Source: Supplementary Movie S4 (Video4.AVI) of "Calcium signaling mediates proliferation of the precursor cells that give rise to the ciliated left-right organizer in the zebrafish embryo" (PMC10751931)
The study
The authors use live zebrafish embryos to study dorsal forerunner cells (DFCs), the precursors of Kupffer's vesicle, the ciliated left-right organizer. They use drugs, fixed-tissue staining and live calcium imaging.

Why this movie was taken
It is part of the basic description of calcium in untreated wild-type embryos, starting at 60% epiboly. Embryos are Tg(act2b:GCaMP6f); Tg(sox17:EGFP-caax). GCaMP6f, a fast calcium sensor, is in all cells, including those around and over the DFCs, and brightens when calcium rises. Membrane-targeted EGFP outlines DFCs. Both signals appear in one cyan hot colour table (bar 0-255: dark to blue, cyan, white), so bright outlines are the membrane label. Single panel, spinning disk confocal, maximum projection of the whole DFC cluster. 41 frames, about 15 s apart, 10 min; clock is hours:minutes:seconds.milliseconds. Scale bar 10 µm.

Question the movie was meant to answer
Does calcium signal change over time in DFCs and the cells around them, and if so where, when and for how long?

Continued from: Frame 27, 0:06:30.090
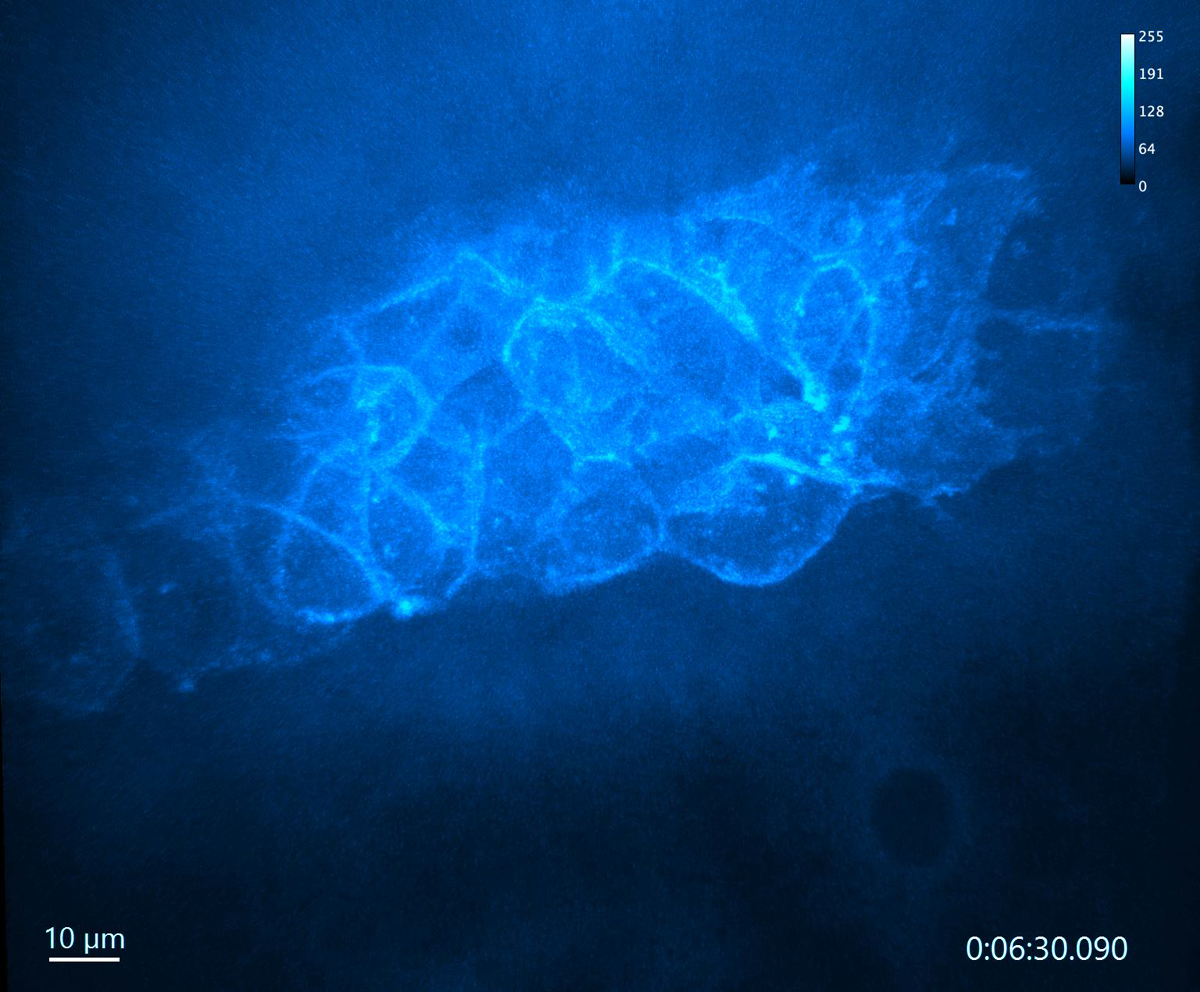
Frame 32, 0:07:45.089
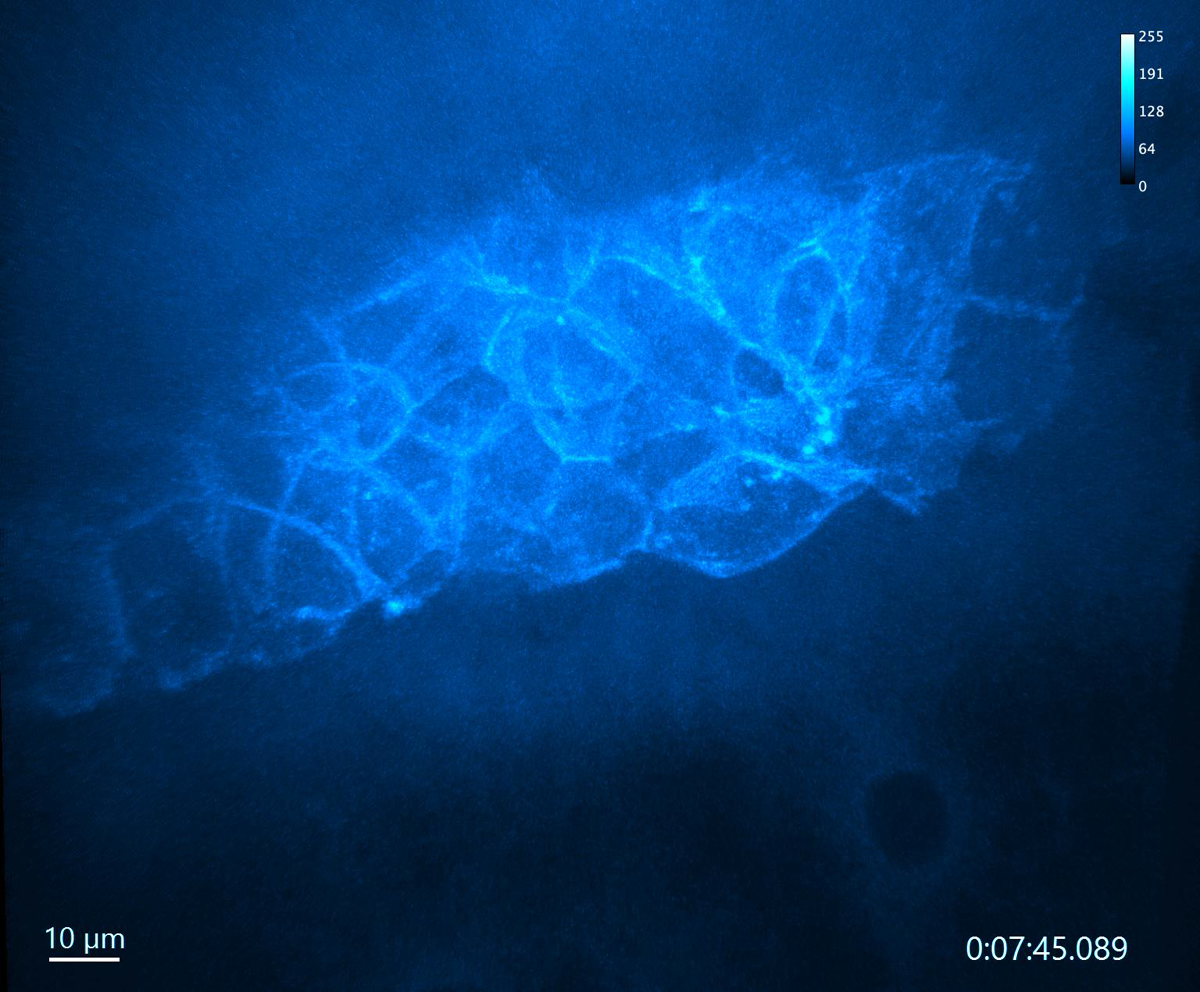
Two strong calcium surges, at opposite flanks, break an otherwise quiet stretch. At 7:00 GCaMP6f brightens most strongly around the junctional patch and fans outward over the DFC lobe and fringes beside it. By 7:15 it is gone. This is not the flank territory that fired at 1:15, 4:00 and 4:45, because the area around that cell's dark oval stays dim and the two areas barely overlap. A different cell at the same junction, either a DFC or one lying over it, probably fired. The outward gradient could mean calcium starts at the contact and spreads, or simply that the cell is thicker there.

At 7:15 calcium rises across the opposite flank, covering several DFC outlines and the thin membrane sheet at their leading edge, some 400 µm² in all. It is gone by 7:30, and no comparable surge follows through 7:45. It occupies the territory that rose weakly at 5:30, so the same overlying cell, or the same DFC group, may have refired.

The gap beside the patch enlarges from 7:00 and becomes a rounded, membrane-bordered opening. Calcium-triggered contraction could have pulled the DFCs apart, but this is one coincidence, and the gap first opened and then shrank without a surge filling the cells around it. The central rounded DFC remains undivided.

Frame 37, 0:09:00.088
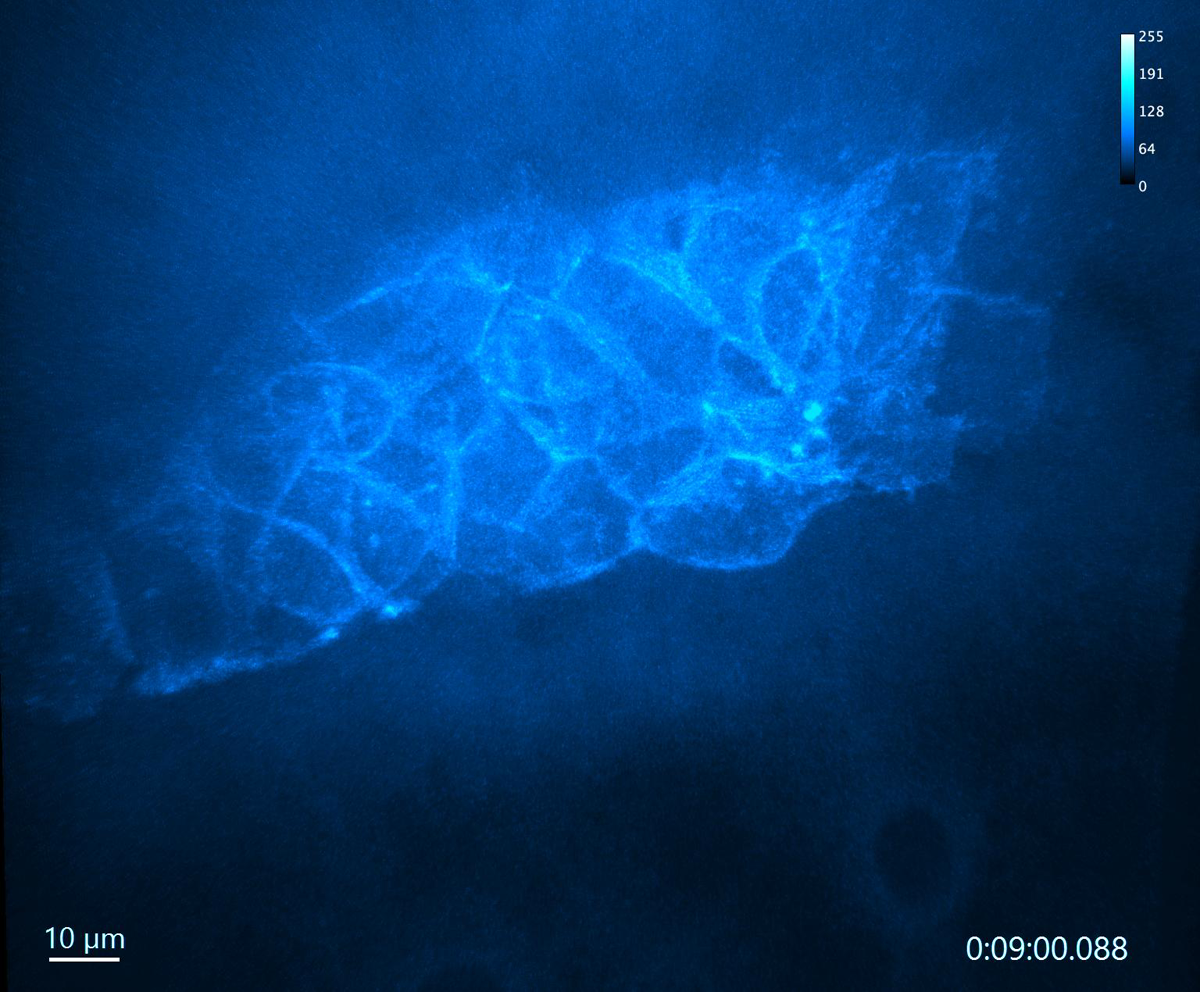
A calcium surge now reaches the leading-edge side of the cluster beside the junctional patch. At 8:15 GCaMP6f covers the large leading DFC outline and adjoining outlines toward the cluster's middle, then largely clears by 8:30. The signal crosses internal EGFP borders and also brightens the dark gap, where no DFC fills the space. That favours a broad cell lying over the DFCs, probably enveloping layer, over DFCs firing together, though glow from above or below could also fill the gap. The flank territory stays dim. The leading-edge corner flares in the same frame, separated from this surge by unlit DFCs.

At 8:45 the patch itself brightens compactly, then separates again into spots by 9:00, consistent with a local calcium rise or membrane overlap. At 9:00 a narrow strip lights up along the loose flank cell's leading margin, leaving its interior dark; this could be local calcium or membrane folding.

After the 8:15 surge, the leading DFC's tapered side draws in and becomes blunter, perhaps through cortical contraction, though one coincidence cannot show cause. The gap narrows to a slit, then partly widens into a wedge. The central DFC becomes more angular without dividing, favouring rearrangement over mitotic rounding.

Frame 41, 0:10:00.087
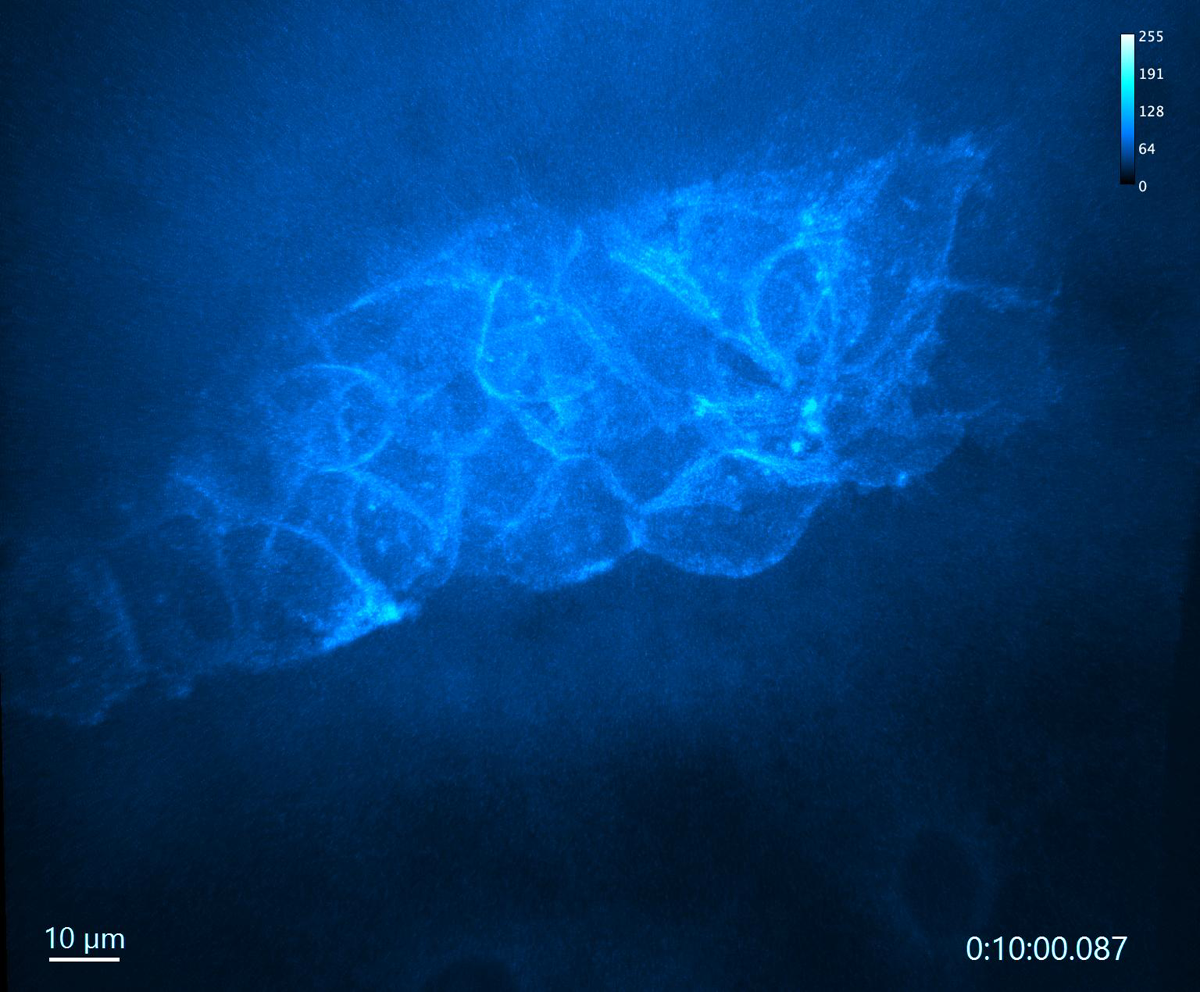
The cluster ends the movie still producing brief, scattered calcium rises while its cells stay joined. The strip along the loose flank cell's leading margin is gone by 9:15, so it was brief, whether calcium or a membrane fold. At 9:15 a small rise lights one side of the leading-edge DFC that filled at 3:30. At 9:30 a diffuse rise fills the cluster's middle and the near side of the large leading DFC, then fades by 9:45. It overlaps the 8:15 site and again crosses EGFP borders and the dark gap, so the same overlying cell or group of DFCs may have refired after about 75 seconds.

At 10:00 signal fills a small wedge at a DFC corner on the leading edge, beside the former strip, leaving most of the cell dim. This is the corner that flared at 2:00, 3:00, 5:00, 5:45 and 8:15. Repeated local calcium rises fit, but bunched membrane would too, and the recording ends before this one's duration is known.

The gap by the junctional patch remains open as a narrow, slanted slit. Ahead of the cluster, a faint ring around a dark oval, perhaps a nucleus in the enveloping or yolk layer, drifts steadily away. The central DFC never divided.

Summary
Dorsal forerunner cells (DFCs) move vegetally as a linked cluster beneath the enveloping layer, before forming Kupffer's vesicle. Through this 10-minute window they stay joined while brief calcium surges appear in and around them against a mostly resting background. Release from internal stores or entry, followed by rapid clearance, would explain the speed.

Surges appear at the leading edge (0:30, 1:30, 3:30), at the flanks (1:15, 1:30, 4:15, 7:00, 7:15) and in probable enveloping-layer territories (2:45, 3:00, 5:15). Several sites repeat: a flank territory beside the bright junctional patch (1:15, 4:00, 4:45), a probable enveloping-layer cell (2:45, 5:15), the opposite flank (weakly at 5:30, strongly at 7:15) and a small leading-edge corner (2:00, 3:00, 5:00, 5:45, 8:15, 10:00). Broad rises overlap the outlined cluster at 3:45, 6:15, 8:15 and 9:30.

Meanwhile, the DFCs reshape and slide past each other, and a gap opens between two of them. One rounded central DFC becomes angular and never divides. Calcium could tune contraction or adhesion here, but no consistent link with shape emerges. In a single-plane movie from the same study, one DFC fired repeatedly over 20 minutes without gross change in shape or position.

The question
Partly answered. Calcium signal clearly changes over time: most surges are high in one frame and near baseline by the next, so they last under about 30 seconds. They are scattered, most often seen at the flanks and leading edge, with repeats at several sites. The leading-edge cell at 3:30 best supports DFC firing, because signal fills its EGFP border; 2:45, 4:15 and 5:15 best support firing in surrounding cells, because signal extends past DFC outlines. At 0:30, 3:00, 3:45, 6:15, 7:15, 8:15 and 9:30, signal crosses outlines, so the source is ambiguous. Shared colour, projection through depth and 15-second sampling prevent firm cell assignment, exact durations or exclusion of fast waves. One embryo cannot establish a typical rate.

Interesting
First, calcium returns to particular places. The flank territory fires three times from a tapered contact beside the junctional patch (1:15, 4:00, 4:45), another cell at that junction fires at 7:00, and one leading-edge corner flares six times. Contacts could be signalling hotspots. I am fairly sure of the recurrence but not of the cells, and folded membrane could contribute at the corner. Second-scale, two-colour imaging with a gap-junction blocker would test whether calcium starts at contacts and spreads.

Second, the membrane-bordered gap by the patch opens between about 4:15 and 5:00, shrinks by half at 6:30, rounds up by 7:45 and is a slit at 10:00. Contraction, loosened adhesion or an early fluid space could explain it. I am confident of the shape change but unsure it is extracellular. A fluid-phase dye, ZO-1 and myosin reporters, and calcium uncaging would help.

Third, the dark oval ahead of the cluster slides sideways at first, then separates from it, mainly after 5:15. If it is a yolk syncytial or enveloping-layer nucleus, those layers may move differently from DFCs. I am confident they separate but unsure of its identity. Layer-specific nuclear labels in three-dimensional tracking would resolve it.

